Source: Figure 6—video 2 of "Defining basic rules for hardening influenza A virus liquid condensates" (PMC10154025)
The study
The authors change temperature, the concentration of inclusion components, or the interactions between viral ribonucleoproteins (vRNPs) in infected cells, and measure the physical properties of the cytosolic viral inclusions.

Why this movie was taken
It is the drug-treated half of a coarsening assay, in which pairs of neighbouring inclusions are followed and their combined outline (aspect ratio) is measured over time; a separate movie shows the vehicle (DMSO) control. A549 human lung cells were infected with PR8 influenza virus, transfected at the same time with tagged viral nucleoprotein (NP), and imaged live after 12 h of infection. This cell received nucleozin, a compound that binds NP. The single panel shows tagged NP, a proxy for vRNPs, in pseudo-colour (brighter means more signal). The caption says GFP-NP; part of the figure legend says mCherry-NP. A white box marks a chosen region. One frame per second; the printed clock runs from 3 to 42 s. Scale bar 10 µm.

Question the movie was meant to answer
How do neighbouring inclusions behave in position, shape and contact with each other over this time in a nucleozin-treated cell?

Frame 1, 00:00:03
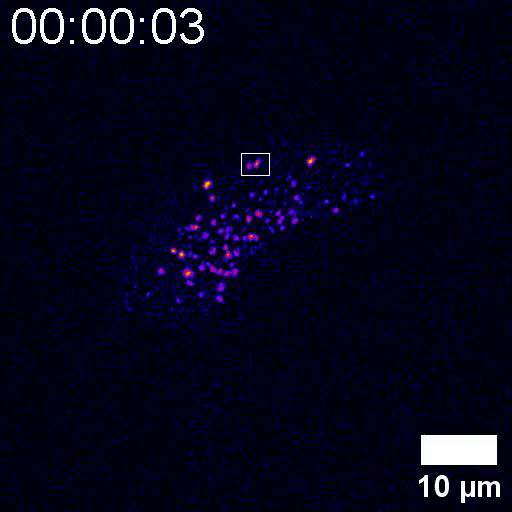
Late in influenza A infection, new viral genome segments leave the nucleus as vRNPs, RNA coated with NP and carrying the polymerase. Other work shows that vRNPs bind Rab11a on recycling-endosome membranes and gather near ER exit sites into inclusions without an enclosing membrane, where the eight segments are thought to meet before packaging. These inclusions normally behave like liquids: they exchange material, touch, fuse and round up. Nucleozin links NP molecules together, so it should strengthen vRNP–vRNP contacts and stiffen the inclusions. The test is whether a touching pair relaxes toward one round body (aspect ratio near 1) or keeps its joint outline.

In this cell, tagged NP is already concentrated into dozens of mostly submicron inclusions, with little signal between them, so the visible vRNPs are largely condensed. The inclusions crowd the cell's middle and thin out toward one end, and a few much brighter ones probably hold more vRNPs. Several lie close enough to touch, including a curved row that has not merged into one body. The boxed pair sits apart from the crowd, centres about 1 µm apart; one member is elongated, perhaps two unresolved inclusions stuck together. A single frame cannot separate arrested fusion from a recent encounter.

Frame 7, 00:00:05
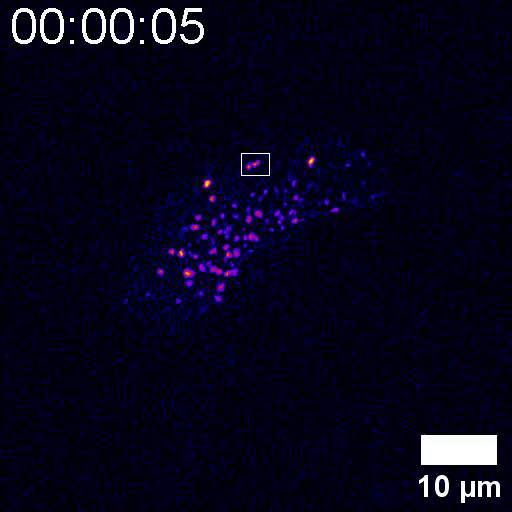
The inclusions jostle without coalescing. In the boxed group, the elongated member tilts toward its neighbour and narrows the gap, so the main peaks come from about 1.1 to 0.9 µm apart and vRNP signal forms a notched chain with three peaks. This supports the earlier guess that the elongated member is two inclusions stuck together. The joint outline keeps its length, about 2.3 µm, but becomes straighter and thinner, so its aspect ratio rises from about 2.5 to 3.3, the opposite of the rounding that surface tension would drive in a freely flowing droplet. Two seconds is too short to call fusion blocked, and lobes this close are near what the optics can separate.

Elsewhere most inclusions stay within a few tenths of a micron of where they were, as expected for bodies caged by crowded cytoplasm or tethered to Rab11a membranes and ER. The curved row keeps its separate members, and a small gap appears partway along it, so its inclusions are probably only loosely attached. One inclusion of a bright neighbouring pair dims and partly recovers by 5 s, which points to leaving focus rather than losing vRNPs.

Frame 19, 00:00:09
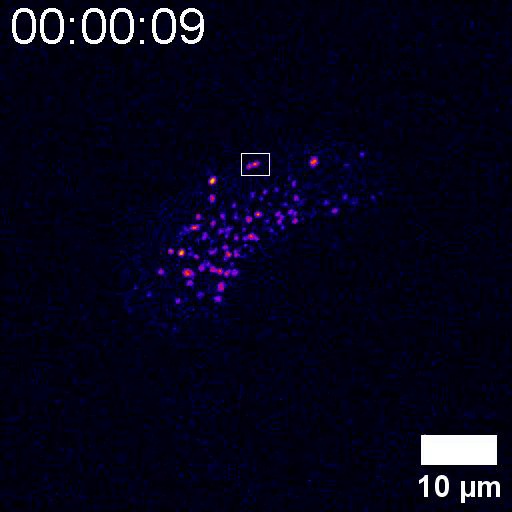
The boxed inclusions do not yet hold a steady contact, and they do not relax into one round body. At 6 and 7 s their three peaks become two lobes about 0.9 µm apart with little tagged NP between them, and the whole group dims at 7 s as if leaving focus. By 8 s signal bridges the lobes again, and at 9 s they form a slanted chain about 2 µm long, three times longer than wide, with the far member brighter. Because the change reverses within seconds, it is more likely tilting, focus drift or a brief parting than vRNPs flowing between lobes. The elongation fits nucleozin-strengthened vRNP contacts resisting surface tension, although four seconds cannot exclude slow fusion.

Meeting also limits coalescence. A very bright inclusion near the edge of the crowd moves about half a micron toward a dimmer neighbour by 7 s, then swings away by 9 s, ending over 2 µm from it without touching. The neighbour barely moves, so this is local motion, perhaps a tug from microtubule motors on Rab11a membranes or sliding along the ER, as seen for inclusions in other infected cells (PMC10695400), not cell drift. Movement can therefore persist in the drug-treated cell. The curved row still keeps its separate members.

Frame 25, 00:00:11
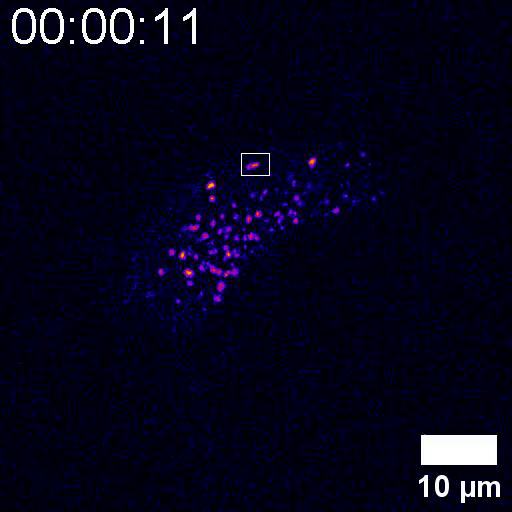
The boxed inclusions now look more tightly joined but still do not round up. The dip between their lobes fills in, so that by 11 s tagged NP forms an almost continuous slanted rod, about 1.8 µm long against 2 µm at 9 s and still over two and a half times as long as wide. vRNPs may be starting to bridge the contact, but lobes this close could also blend through a slight tilt or focus change. The lasting elongation still fits nucleozin-stiffened vRNP contacts relaxing slowly, if at all; eight seconds alone cannot show that the drug is the cause.

The very bright inclusion at the edge of the crowd reverses again: it hardly moves until 10 s, then shifts about half a micron toward its nearly stationary neighbour, leaving them about 1.7 µm apart. Back-and-forth motion suggests a tether or opposing motors rather than attraction between inclusions. Within the crowd, the curved row remains lobed, and inclusions mostly keep their places.

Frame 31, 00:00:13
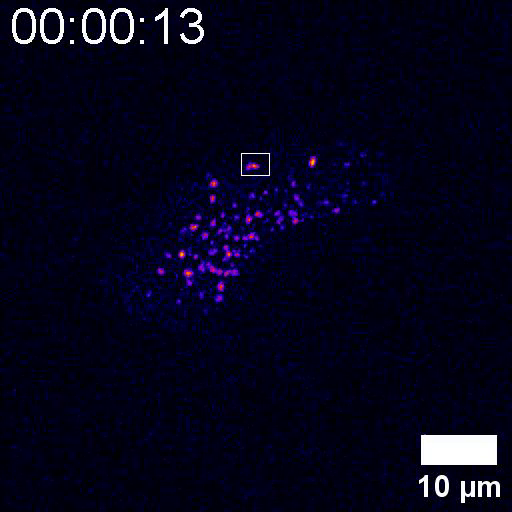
The boxed inclusions keep their contact but not the smooth rod they formed at 11 s. By 12 s a dip in tagged NP reappears between a small lobe and a larger one, and at 13 s they form a slightly bent chain, still about 1.8 µm long and more than twice as long as wide. This weakens my suggestion that vRNPs were beginning to bridge the contact; the lobes were more likely blurred together by tilt or focus. Inclusions that adhere, pivot and stay elongated are what nucleozin-strengthened vRNP contacts would predict, though a loose tether between separate inclusions, such as shared Rab11a membrane, would look similar.

The very bright inclusion at the crowd's edge shifts slightly sideways by 12 s, then jumps back about 0.7 µm by 13 s. It ends about 2 µm from its nearly still neighbour, again without meeting it. Its dimming at 13 s probably reflects leaving focus rather than losing vRNPs. The curved row remains lobed, so crowding alone is not producing coalescence there.

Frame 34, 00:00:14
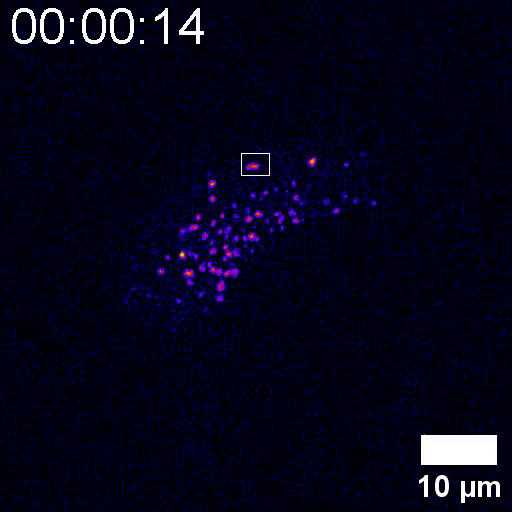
Within one second the boxed inclusions straighten from a bent chain into a smoother, slightly tilted rod, yet remain about 1.8 µm long and far from round, with an aspect ratio near 2.3. The smooth outline seen at 11 s has now gone and returned, which supports reorientation or focus change rather than steady mixing of vRNPs across the contact. The group behaves like joined bodies that flex while keeping their long axis. That fits nucleozin-strengthened vRNP contacts, but shared Rab11a membrane could also hold them together.

The very bright inclusion at the crowd's edge slips sideways by only about 0.3 µm and stays nearly 2 µm from its still neighbour, a smaller step than its last jump and again no encounter. In the curved row, the end members now crowd into a broader patch of tagged NP while a gap remains farther along. They may have pressed together, but a single frame at this resolution cannot show fusion. On the crowd's flank, the dimmer member of the bright pair has drifted since 11 s from about 1.4 to 1.9 µm from its partner, dimming as it goes, so that pair is separating.

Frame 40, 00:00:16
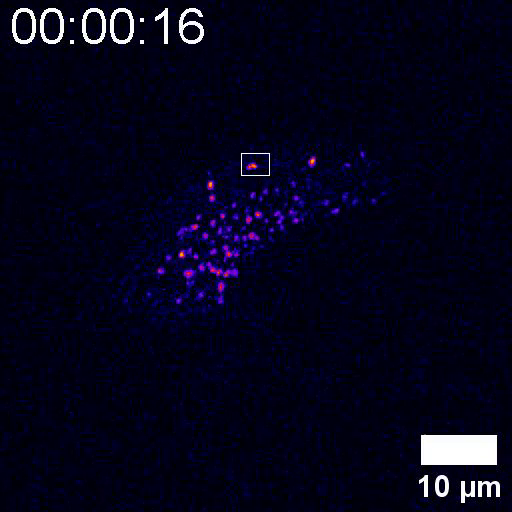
The boxed inclusions draw closer in one step but stop well short of rounding. At 15 s they are still a slanted rod about 1.7 µm long, with tagged NP brightening toward one end. By 16 s the outline is about 1.4 µm long, its aspect ratio has fallen from 2.1 to 1.9, and a brighter and a dimmer lobe lie about 0.6 µm apart with only a slight notch. This is the direction relaxation would take, and vRNPs may be starting to mix across the contact. A rod tilting out of the plane would also look shorter, and the group's total signal drops slightly in this frame, so flow is not shown.

The very bright inclusion at the crowd's edge stretches along the line to its neighbour and closes from 2 to about 1.6 µm by 15 s, then backs off slightly by 16 s. Its stretched outline could be motion during exposure, a directional pull, or two inclusions seen together. The neighbour stays put, which again favours a tug on one inclusion over mutual attraction. The curved row's members crowd together but keep separate peaks, so pressing together has not become visible fusion.

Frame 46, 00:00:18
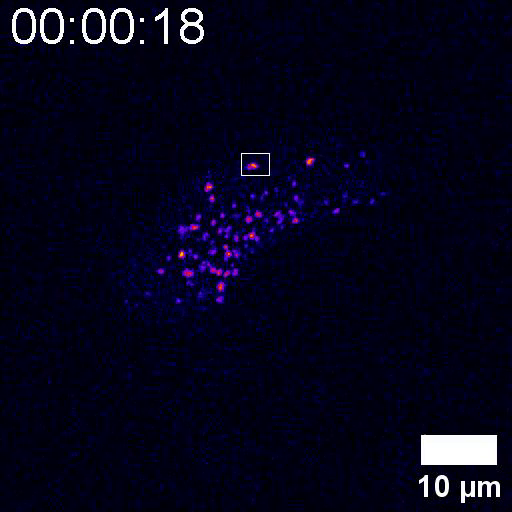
Contact between inclusions is again proving reversible. In the curved row, the end members that formed a broad patch of tagged NP from 14 s, and stayed crowded through 17 s, resolve by 18 s into separate peaks with a gap between them. They had probably pressed together or overlapped in projection without fusing. Liquid inclusions also divide in cells without the drug (PMC6456594), so parting alone does not show stiffness, and sharper focus at 18 s may exaggerate the gap.

The boxed group keeps the shorter form it reached at 16 s, about 1.4 µm long and just under twice as long as wide. Its dim end lobe shrinks to a shoulder by 17 s while the main lobe brightens, and by 18 s a bright middle tapers toward both ends. The shortening has thus lasted three seconds and the peaks have blended, which could be a first, partial step of relaxation. Earlier smooth phases reversed, however, and a tilted pair would look the same.

The very bright inclusion slips sideways by about 0.3 µm and its outline broadens and bends, yet it stays some 1.5 µm from its still neighbour. Its irregular shape could reflect several adhering inclusions or motion during exposure.

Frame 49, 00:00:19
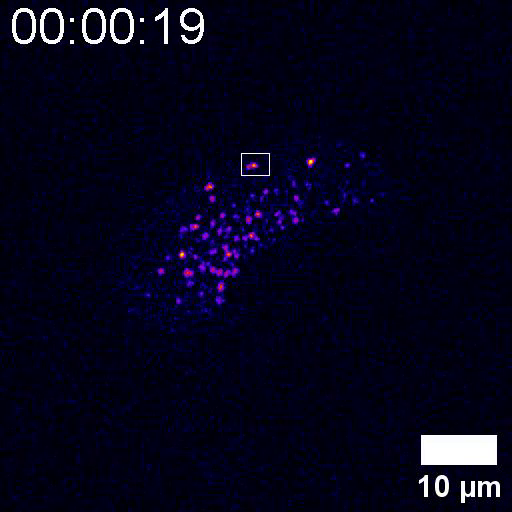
The boxed inclusions stay attached but again fail to become one round body. The smooth outline of 18 s splits within a second into a brighter lobe and a dimmer one along the same slanted axis, and the outline lengthens from about 1.4 to 1.6 µm, more than twice as long as wide. Part of the shortening since 16 s is thus undone, so vRNPs had probably not mixed fully across the contact; pivoting or focus shift could explain both changes. A joint that gives and then opens again fits nucleozin-strengthened vRNP contacts.

In the curved row, the gap of 18 s narrows and the members form a beaded arc with about four distinct peaks. They seem to touch and part repeatedly while keeping their identities.

The very bright inclusion at the crowd's edge broadens sideways and looks lobed, still about 1.6 µm from its neighbour, which favours a cluster of adhering inclusions. Another isolated bright inclusion, beyond the boxed group, turns from bent to more compact and brighter. That could be relaxation, but one frame cannot separate it from rotation or sharper focus.

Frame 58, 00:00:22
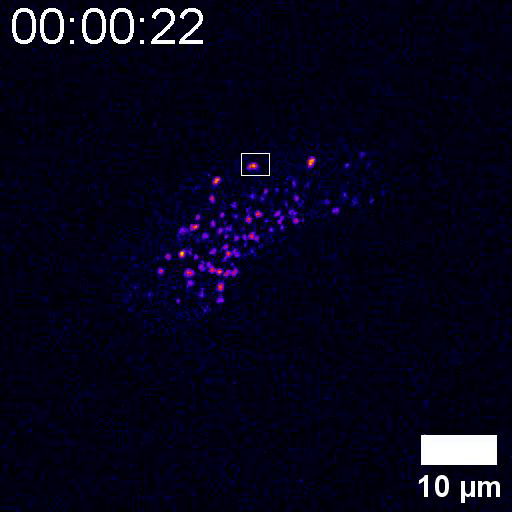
The boxed inclusions compact again and further, without yet becoming round. The outline shortens from about 1.6 µm at 19 s to 1.3–1.4 µm at 21–22 s, its aspect ratio falls to about 1.7, and the two lobes overlap, with peaks only about 0.4 µm apart. The group's tagged NP does not dim as it shortens, so little of it has left focus. Either vRNPs are partly mixing across a stiff contact, or the joined pair is turning more end-on. Slow, incomplete relaxation and a hinge would both fit nucleozin-strengthened contacts, though this cell alone cannot show that the drug is responsible.

The very bright inclusion at the crowd's edge holds still until 20 s, then moves away from its stationary neighbour by about 0.6 µm in the next second and slightly more in the one after, widening their separation from 1.5 to about 2.4 µm. Two successive steps in much the same direction suggest transport, probably by motors on Rab11a membranes, and its shape narrows as it leaves.

The isolated inclusion beyond the boxed group, compact at 19 s, is elongated again with two close peaks, so its compaction was probably rotation or focus rather than relaxation. The curved row stays beaded, its members touching more continuously without becoming one body.

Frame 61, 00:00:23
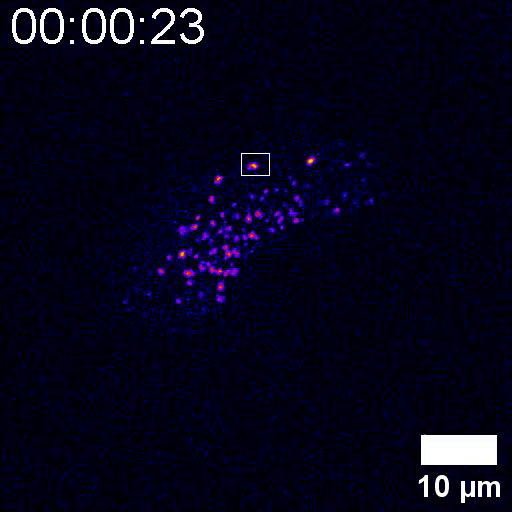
The boxed inclusions reach their most compact form so far. The two overlapping lobes of 22 s become one brighter lobe with a dimmer tail along almost the same axis, in an outline now about 1.2 µm long and 1.6–1.7 times as long as wide, roughly half the aspect ratio at 5 s. With total tagged NP little changed, this could be partial coalescence of vRNPs, or the pair seen more end-on. It is still not round, and earlier smooth phases reversed, so nucleozin-stiffened contacts that relax slowly or not at all remain compatible with it.

The very bright inclusion at the crowd's edge takes a third consecutive step away from its stationary neighbour, now about 0.3 µm, widening the gap to roughly 2.7 µm. The continued direction strengthens the case for motor-driven transport, although the step is smaller than the last two.

The isolated inclusion beyond the boxed group is compact and brighter again. This second compaction, after the first one reversed, points to rotation or focus rather than lasting relaxation. In the curved row, end members blend into a patch again, as they did before separating at 18 s, so this is not evidence of fusion.

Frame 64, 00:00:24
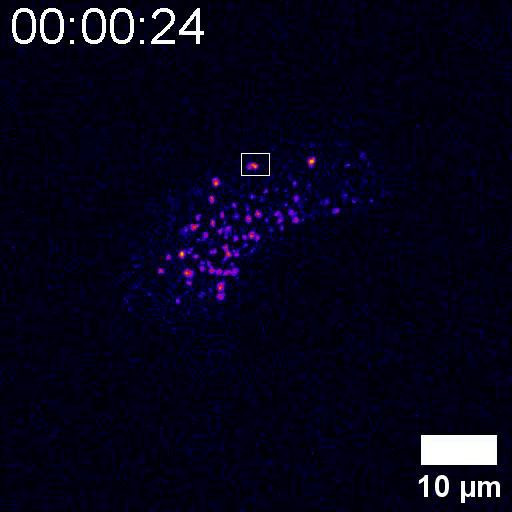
The inclusion that seemed to be travelling out from the crowd reverses. After three steps away, the very bright body moves back about 0.5 µm in one second, cutting the gap to its nearly still neighbour from about 2.7 to 2.2 µm. My case for sustained motor transport is therefore weaker: short pulls in opposing directions, or recoil on a tether such as Rab11a membrane, fit better.

The boxed inclusions remain joined and give back some of their compaction. The dimmer tail of 23 s reads again as a lobe beside the brighter one, in a slightly arched outline about 1.5 µm long. The outline broadens as well, so its aspect ratio stays near 1.8. A joint that keeps opening and closing favours pivoting or focus change over vRNPs flowing steadily across the contact, as nucleozin-strengthened contacts would predict.

In the curved row, the blended end of 23 s becomes a thinner string of beads. Just beside it, two inclusions close from about 1.6 to 1.3 µm between centres and now seem to touch, yet keep two peaks: an encounter, not fusion.

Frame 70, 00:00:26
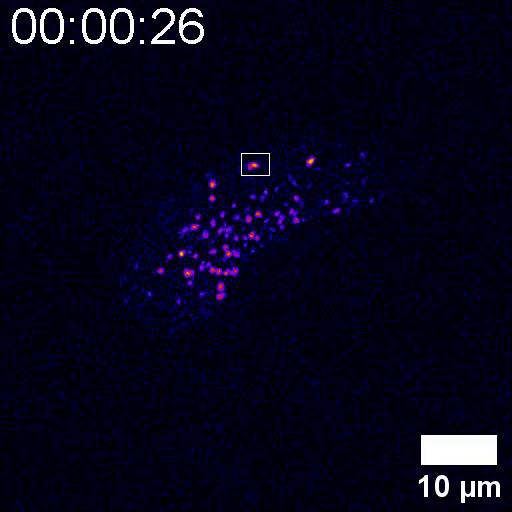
The boxed inclusions remain stuck together, and their rounding has stalled. Their arched pair of lobes persists at 25 s, and by 26 s it is a slanted outline with one bright lobe tapering into a dimmer one, about 1.5 µm long and 1.7 times as long as wide in both frames. They are shorter and fuller than the 1.8 µm rod of 14 s but no rounder than at 22 s. A partial, arrested relaxation is compatible with nucleozin-strengthened vRNP contacts, as is a bent pair of separate bodies; without the control the drug's role is not shown.

The very bright inclusion at the crowd's edge drifts outward only about 0.2 µm by 25 s while broadening sideways, then jumps about 0.8 µm back by 26 s, ending some 1.8 µm from its still neighbour. Slow drift followed by a fast return suits intermittent motor pulls or tether recoil better than attraction.

The recently met pair beside the curved row stays in contact, about 1.3 µm between centres, with two clear peaks. Its dimmer member has brightened since 23 s, gaining vRNPs or moving into focus. The row again resolves into separate beads. The isolated inclusion beyond the boxed group elongates once more, so its compact form did not last.

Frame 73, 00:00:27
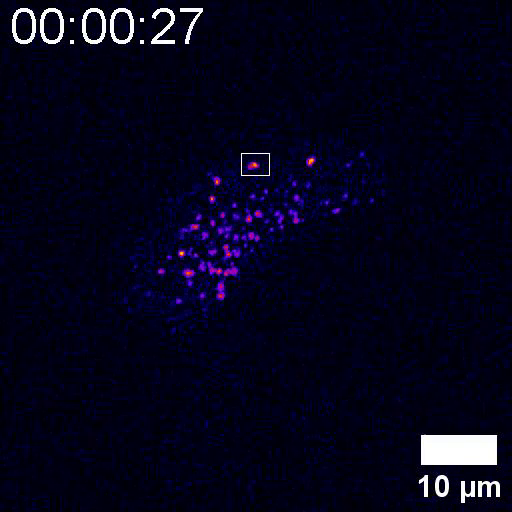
Inclusions in this cell remain mobile, and moving does not bring them into lasting unions. The very bright inclusion at the crowd's edge undoes its fast return within a second: it moves off obliquely by about 0.75 µm, widening the gap to its almost stationary neighbour from 1.8 to about 2.4 µm. Equally fast steps both ways weaken my slow-drift-then-recoil picture. Its runs out and back since 20 s follow nearly one line, so alternating pulls along a track, a microtubule or perhaps an ER tubule, fit better than free swinging on a tether.

The boxed inclusions keep their joint, slanted outline, about 1.4–1.5 µm long and 1.7 times as long as wide, with a bright lobe beside a dimmer one. They hold this half-compacted form without rounding further, which still fits nucleozin-strengthened vRNP contacts.

The pair that met beside the curved row remains touching and still shows two peaks after three seconds. One member dims while the other continues to brighten. That could be vRNP transfer, but a tilt that moves one out of focus as the other comes in would look the same. Members at one end of the row blend into a patch again, a state that has reversed before.

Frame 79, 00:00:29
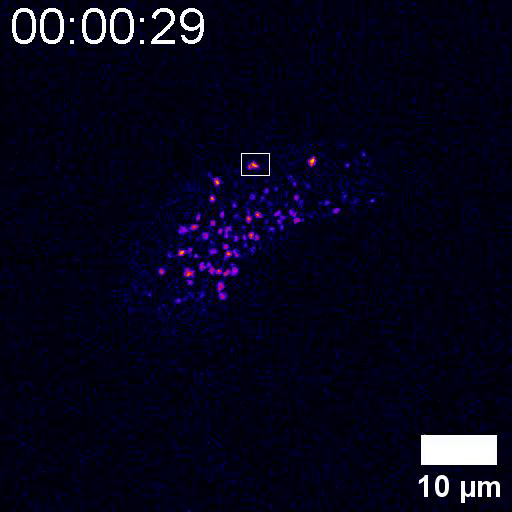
The inclusions keep touching and pivoting without merging. In the boxed group the bright lobe swings across the long axis at 28 s, and at 29 s the pair forms a chevron, with a bright arched ridge beside a dimmer lobe. The outline stays about 1.5 µm long but widens to about 0.9 µm, so its aspect ratio falls to 1.6 through bending rather than smoothing: relief increases, whereas relaxing droplets would lose it. That fits nucleozin-strengthened vRNP contacts, although sharper focus may contribute.

The pair that met beside the curved row turns as a unit: one member slips sideways by about 0.3 µm while centre spacing stays near 1.3 µm. The dimmed member brightens again at 28 s without its partner fading, which supports focus change over vRNP transfer. Five seconds of contact have not produced fusion. The row itself returns to separate beads.

The very bright inclusion at the crowd's edge pauses, staying about 2.3 µm from its neighbour, so its swings are intermittent. On the crowd's flank, a dim patch of tagged NP beside a brighter inclusion, faintly visible on and off since about 12 s, strengthens again, probably vRNPs moving into focus rather than newly condensing.

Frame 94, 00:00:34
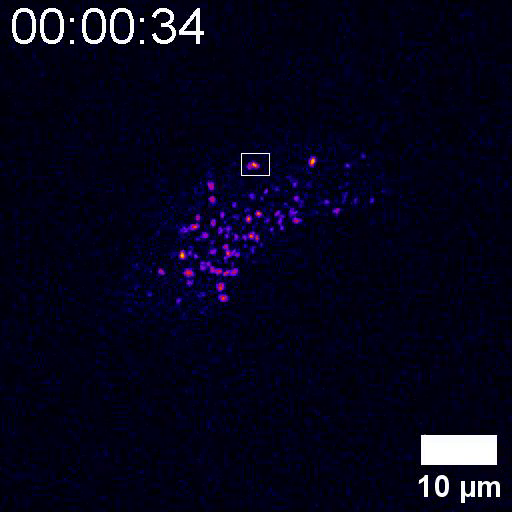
Contact here ends in separation rather than fusion. The pair that met beside the curved row at 24 s parts by 31 s: its centres spread from about 1.3 to 1.5 µm, a darker gap opens, and both members stay distinct through 34 s. Some six seconds of apparent contact left no lasting bond, so nucleozin does not glue every meeting pair. One member is now clearly brighter than before the meeting while the other is unchanged, so it has come into better focus or gained vRNPs from elsewhere. Stiff surfaces that barely mix would behave this way, although a simple near-miss in depth would too.

The boxed inclusions stay together, their chevron settling into a flatter, arched pair of lobes 1.4–1.6 µm long. Their aspect ratio only wavers between 1.6 and 1.8, so the partial compaction of 16–23 s has not gone on to round them. Their contact outlasts the other pair's, so an older junction or shared Rab11a membrane probably holds them.

The very bright inclusion at the crowd's edge barely moves until 32 s, then takes two steps of about 0.5 µm toward its still neighbour, ending roughly 1.8 µm away, dimmer and without contact. The flank patch strengthened at 28–30 s fades at 31 s and returns by 33 s, supporting a focus change over new condensation.

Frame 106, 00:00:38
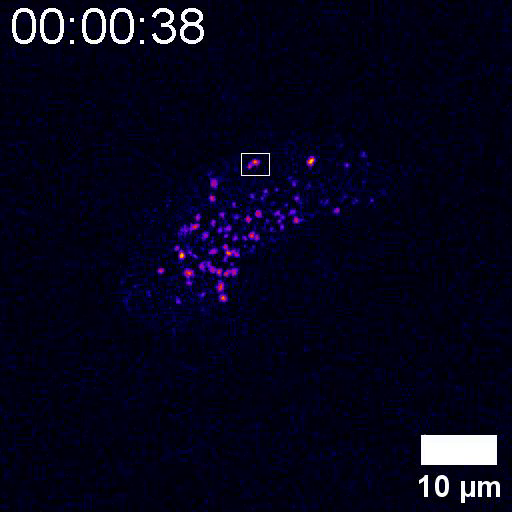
The boxed inclusions stretch out again, undoing most of their earlier compaction. They keep a flat, arched form until 36 s, already lengthening to about 1.6–1.8 µm. Within the next second they tilt about 25° and open into a slanted chain with a brighter and a dimmer lobe. By 37–38 s the outline is about 1.9 µm long, its aspect ratio has risen from 1.8 at 34 s to 2.3–2.5, and the lobes lie about 0.9 µm apart, with a notch at half the dimmer lobe's brightness. Total tagged NP hardly changes, so two bodies have resolved again from the compact phase: vRNPs had not mixed into one. Adhering bodies that turn back into the plane, or are pulled along their axis, would do this, as nucleozin-strengthened contacts or shared Rab11a membrane allow. Liquid inclusions can divide too (PMC6456594), so this alone does not prove stiffness.

The very bright inclusion at the crowd's edge steps about 0.5 µm at 35 s, brightening as it comes within 1.4 µm of its neighbour, its closest approach so far. It then retreats, mostly in one jump of 0.7 µm, and by 38 s lies about 2 µm away and dimmer, so proximity again leads to no union. The pair that parted by 31 s stays about 1.4–1.5 µm apart. The curved row remains beaded.

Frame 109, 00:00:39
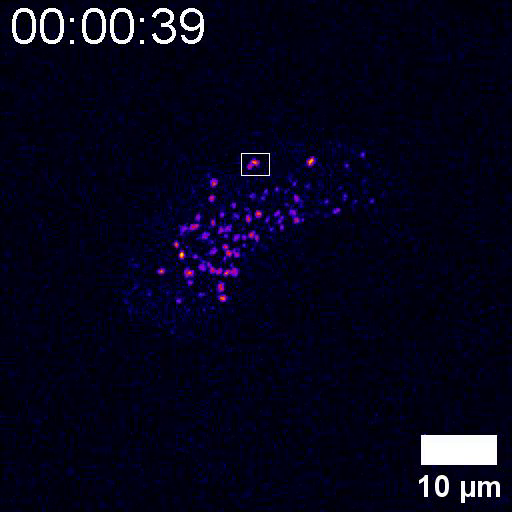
Inclusions in this cell still separate more readily than they merge. Within one second, a dim inclusion that came into view only at 38 s beside one of the brightest bodies on the crowd's flank shifts about 0.4 µm away, widening their centre spacing from roughly 1.1 to 1.5 µm and opening a clear gap. It also brightens, so some of its apparent movement may come from a change in depth, and this was probably proximity rather than a stiff bond.

The boxed inclusions stay joined and extended, about 1.9 µm long. The brighter lobe arches over the dimmer one, much like the chevron at 29 s but with the lobes farther apart, at about 0.8 µm. The returning bend supports an attachment that flexes without rounding up, as nucleozin-strengthened vRNP contacts or shared Rab11a membrane could produce.

The inclusion that made the large swings pauses about 2 µm from its neighbour, becoming compact and slightly brighter, probably through focus or rotation. The pair that parted by 31 s remains about 1.4 µm apart, and the curved row stays beaded.

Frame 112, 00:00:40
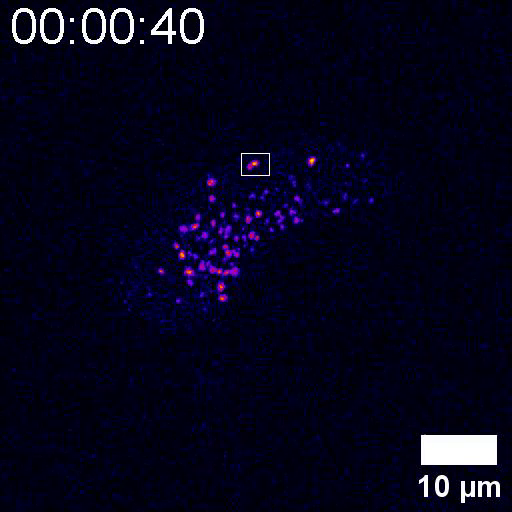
The boxed inclusions straighten from last second's chevron into a slanted rod, still joined and still far from round, about 1.7–1.8 µm long and 2.3 times as long as wide. The bright lobe drops into line with the dimmer one and the notch between them becomes shallow, while their peaks stay about 0.75–0.8 µm apart. The outline is only slightly shorter than at 39 s, so this is better read as the joint unbending than as vRNPs flowing together. A flexible but lasting attachment still fits nucleozin-strengthened vRNP contacts or shared Rab11a membrane.

The inclusion that made the large swings slips sideways by about 0.4 µm and broadens, ending its pause but staying some 2.1 µm from its still neighbour. The flank pair remains separated by about 1.4 µm, so its gap did not close again at once. The curved row's beads touch more continuously, though separate peaks persist. The isolated inclusion beyond the boxed group looks compact again, a form it has repeatedly lost.

